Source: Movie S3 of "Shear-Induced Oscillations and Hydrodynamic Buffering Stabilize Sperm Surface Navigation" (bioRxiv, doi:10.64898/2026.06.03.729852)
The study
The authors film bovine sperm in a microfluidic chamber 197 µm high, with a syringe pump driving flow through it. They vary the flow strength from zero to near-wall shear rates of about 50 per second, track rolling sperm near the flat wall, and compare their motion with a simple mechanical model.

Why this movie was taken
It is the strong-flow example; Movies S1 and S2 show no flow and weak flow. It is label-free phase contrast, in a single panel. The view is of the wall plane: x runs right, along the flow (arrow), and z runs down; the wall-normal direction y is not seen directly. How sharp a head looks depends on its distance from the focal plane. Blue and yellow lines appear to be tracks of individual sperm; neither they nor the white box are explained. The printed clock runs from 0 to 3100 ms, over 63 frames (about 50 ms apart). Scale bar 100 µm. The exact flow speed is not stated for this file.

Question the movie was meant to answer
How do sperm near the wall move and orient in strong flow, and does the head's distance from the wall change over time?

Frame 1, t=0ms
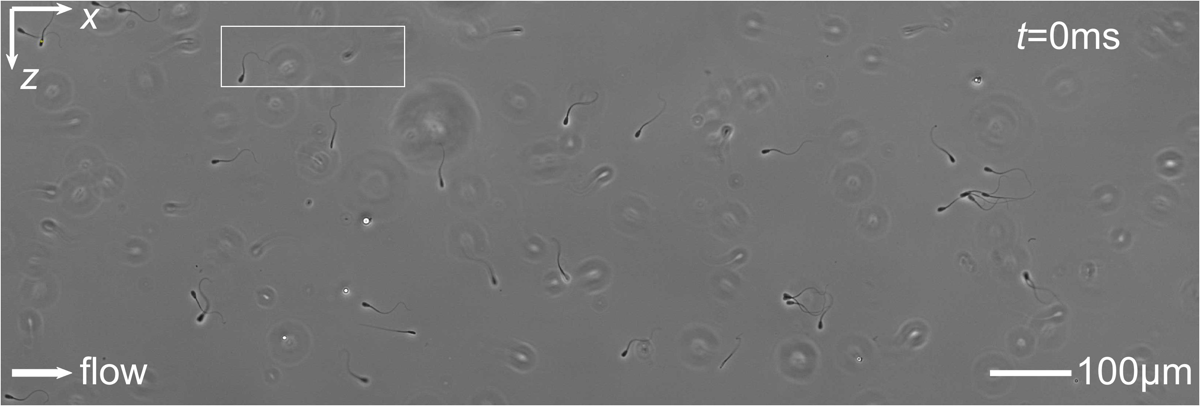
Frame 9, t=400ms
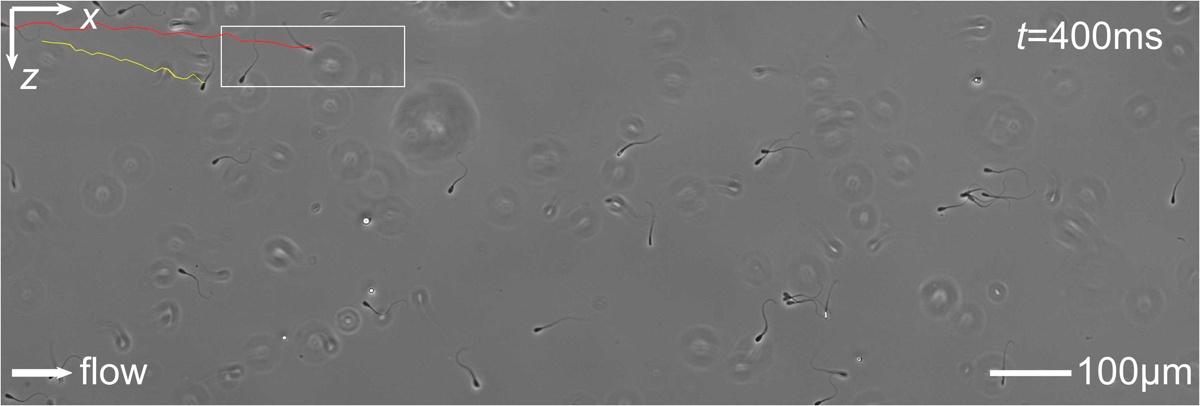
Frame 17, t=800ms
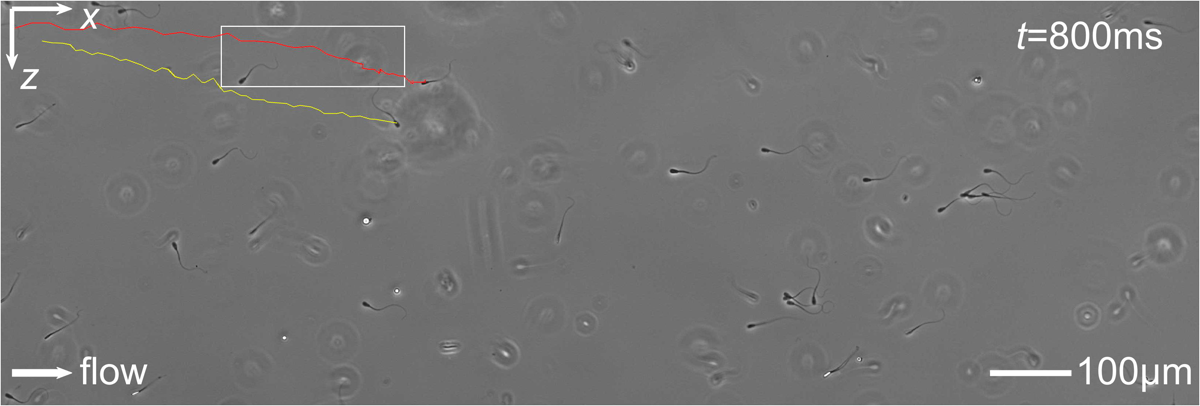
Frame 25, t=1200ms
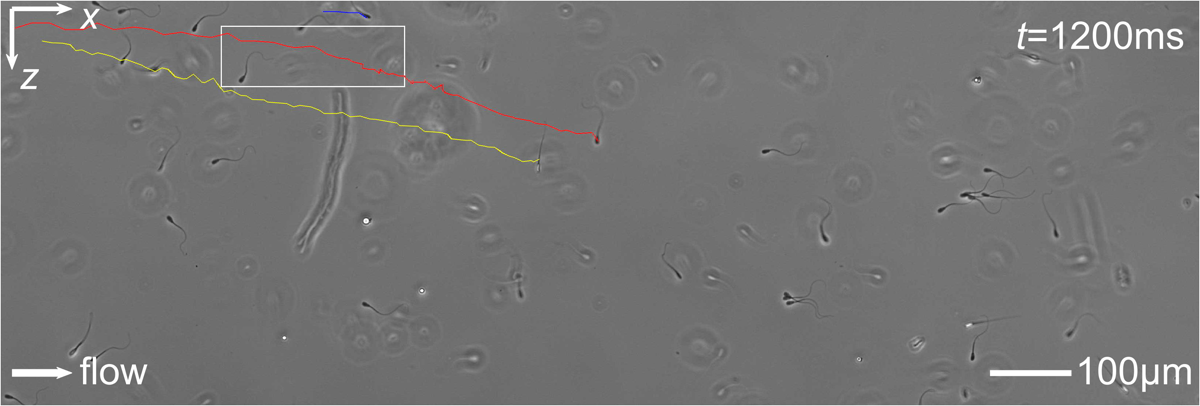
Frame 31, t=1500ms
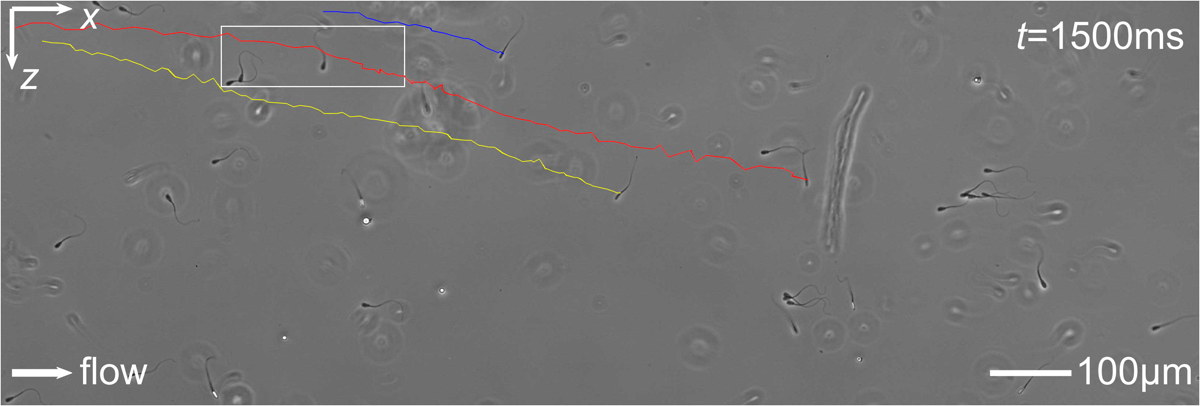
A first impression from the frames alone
Heading and downstream speed swing together around the crossflow direction, as if heading and height form one oscillator. Seen: the leading tracked cell is slow and turned upstream at about 600-850 ms, fast across the flow at about 1200-1450 ms, slow and turned upstream at about 1650-2000 ms, then fast again. The upper tracked cell is slow near 1500-1850 ms, fast at about 2000-2550 ms, and slow again from 2750 ms. The heading swings around +z and does not tumble through full turns. Established: near a wall, downstream advection rises with height, and propulsion near 150 µm/s cannot produce the full speed changes. Inference: shear, wall interaction and rolling propulsion make the head rise and sink as it swings, giving a bounded oscillation in strong flow in place of steady upstream rheotaxis. Height is not measured, and no cell shows more than two slow episodes.

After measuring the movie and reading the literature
Sperm in fast flow swing and bob
In one strong-flow recording, three marked bull sperm pointed across the stream and swung to and fro, drifting more slowly when turned upstream; the source paper already describes this swing with a rise and fall from the wall, but here height was not measured and its link to heading is unproven.

The swing is real, but it is the result that the paper made this movie to show. The added claim, that heading and height act as one oscillator, is not established by it.

Sperm swept along a wall by strong flow do not settle into upstream swimming. In 3 of 3 marked cells the head points roughly across the stream and swings to both sides, and the cell drifts more slowly when turned upstream (r = -0.71, -0.62, -0.78; headings checked). Each cell completes no more than about two swings, so single-cell evidence is weak (p = 0.20, 0.11, 0.03) and the combined value is 0.02. Six of eight short unmarked tracks share the sign; one has the opposite sign and one none. The one marked cell without flow circles, and the one in weak flow stays upstream.

The decisive test for height would be a direct three-dimensional measurement, which this movie cannot give. The best substitute came out partly against the claim. A cell facing upstream subtracts its own swimming from its drift. That effect predicts a slope equal to swimming speed, and the slopes found are 247, 168 and 268 µm/s against the paper's mean of 213. Once it is removed, correlation between heading and the remaining speed is only -0.14, +0.20 and -0.23. So the visible link between heading and speed is mostly explained without height.

Height probably does change. The remaining speed still varies by 353-574 µm/s in all three cells, which the flow profile would turn into roughly 5-24 µm from the wall at the assumed flow strength. Head darkness falls with speed in red and blue but not in yellow, and exceeds the control movies' range clearly only in red. Shared pump pulsation does not fit: red and yellow vary oppositely, although the other two pairs correlate at +0.5.

The source paper names the state near-surface oscillation and reports swinging heading with oscillating wall distance. Fig. 1b plots a heading trace, Fig. S2 shows blur cycles matching red, and Fig. 3a models heading, pitch and height. A closely similar oscillation is known in E. coli (PMC6668461). What remains new is only the plot of single-cell speed against heading. A possible delay between height and heading was tested, but it depends on the correction used and scatters between cells. The cause, pitch and torques remain untested here.

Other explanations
1. Swimming projection alone. For: it accounts for the zero-lag link in slope and sign. Against: it leaves 353-574 µm/s of speed change in 3 of 3 cells. As the sole cause of all speed change 0.05; as the main cause of the heading-speed link 0.5.
2. Height changes not tied to heading by a fixed phase. For: weak corrected correlations, and the best lag ranges from 150 to 400 ms. Against: each corrected trace does reach -0.7 to -0.9 at some positive lag, though lag was chosen after the fact. 0.2.
3. Changing swimming speed rather than height. For: not measurable here. Against: crossflow speed is fairly steady. 0.05.
4. Aliasing of the roughly 21 Hz beat at 20 frames per second. Against: net displacement cannot alias to this size, and the 60 fps heading trace in Fig. 1b swings slowly. 0.03.
5. Pump pulsation. For: vx of red-blue and yellow-blue correlate at +0.50 and +0.52. Against: red-yellow is -0.50 over 40 frames, so there is no shared pulse of all cells. 0.03.
6. Tracking or focus drift. Against: overlay tips lie on heads; stuck cells steady. 0.01.

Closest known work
Nearest, PMC6668461 (opened): E. coli at surfaces, 1-50 per second. Same: upstream swimming gives way to oscillation about the crossflow direction, by vorticity pitching the cell and flow advecting its ends. Differs: bacteria, fixed height assumed in the parts read, frequency measured. PMC9135748 (opened): droplets in a channel, closed loops of orientation against position, mostly upstream; not flagellated. PMC4031982 (opened): bull and human sperm at 0.2-9 per second; no oscillation in the passages read. PMC8387022 (opened): rolling bovine sperm; no high-shear oscillation in the passages read. PMC4804285: seen in search only. Left as new beyond the source paper: only the single-cell speed-heading measurement.

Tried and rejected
First heading method (connected tail pixels) lost too many frames; replaced. A fixed lag between speed and heading looked consistent but did not survive geometric correction. Heading-speed correlation as evidence of height: rejected, because projection explains it. My earlier claim that red's 890 µm/s range exceeds propulsion used frames without reliable heading; on reliable frames it is 700 against 401 available from propulsion. Automatic linking gave few usable cells; #7 duplicates yellow. Re-run with G = 0.9 or 0.97 mostly lost the oscillation; it simplifies wall collisions and is only indicative.

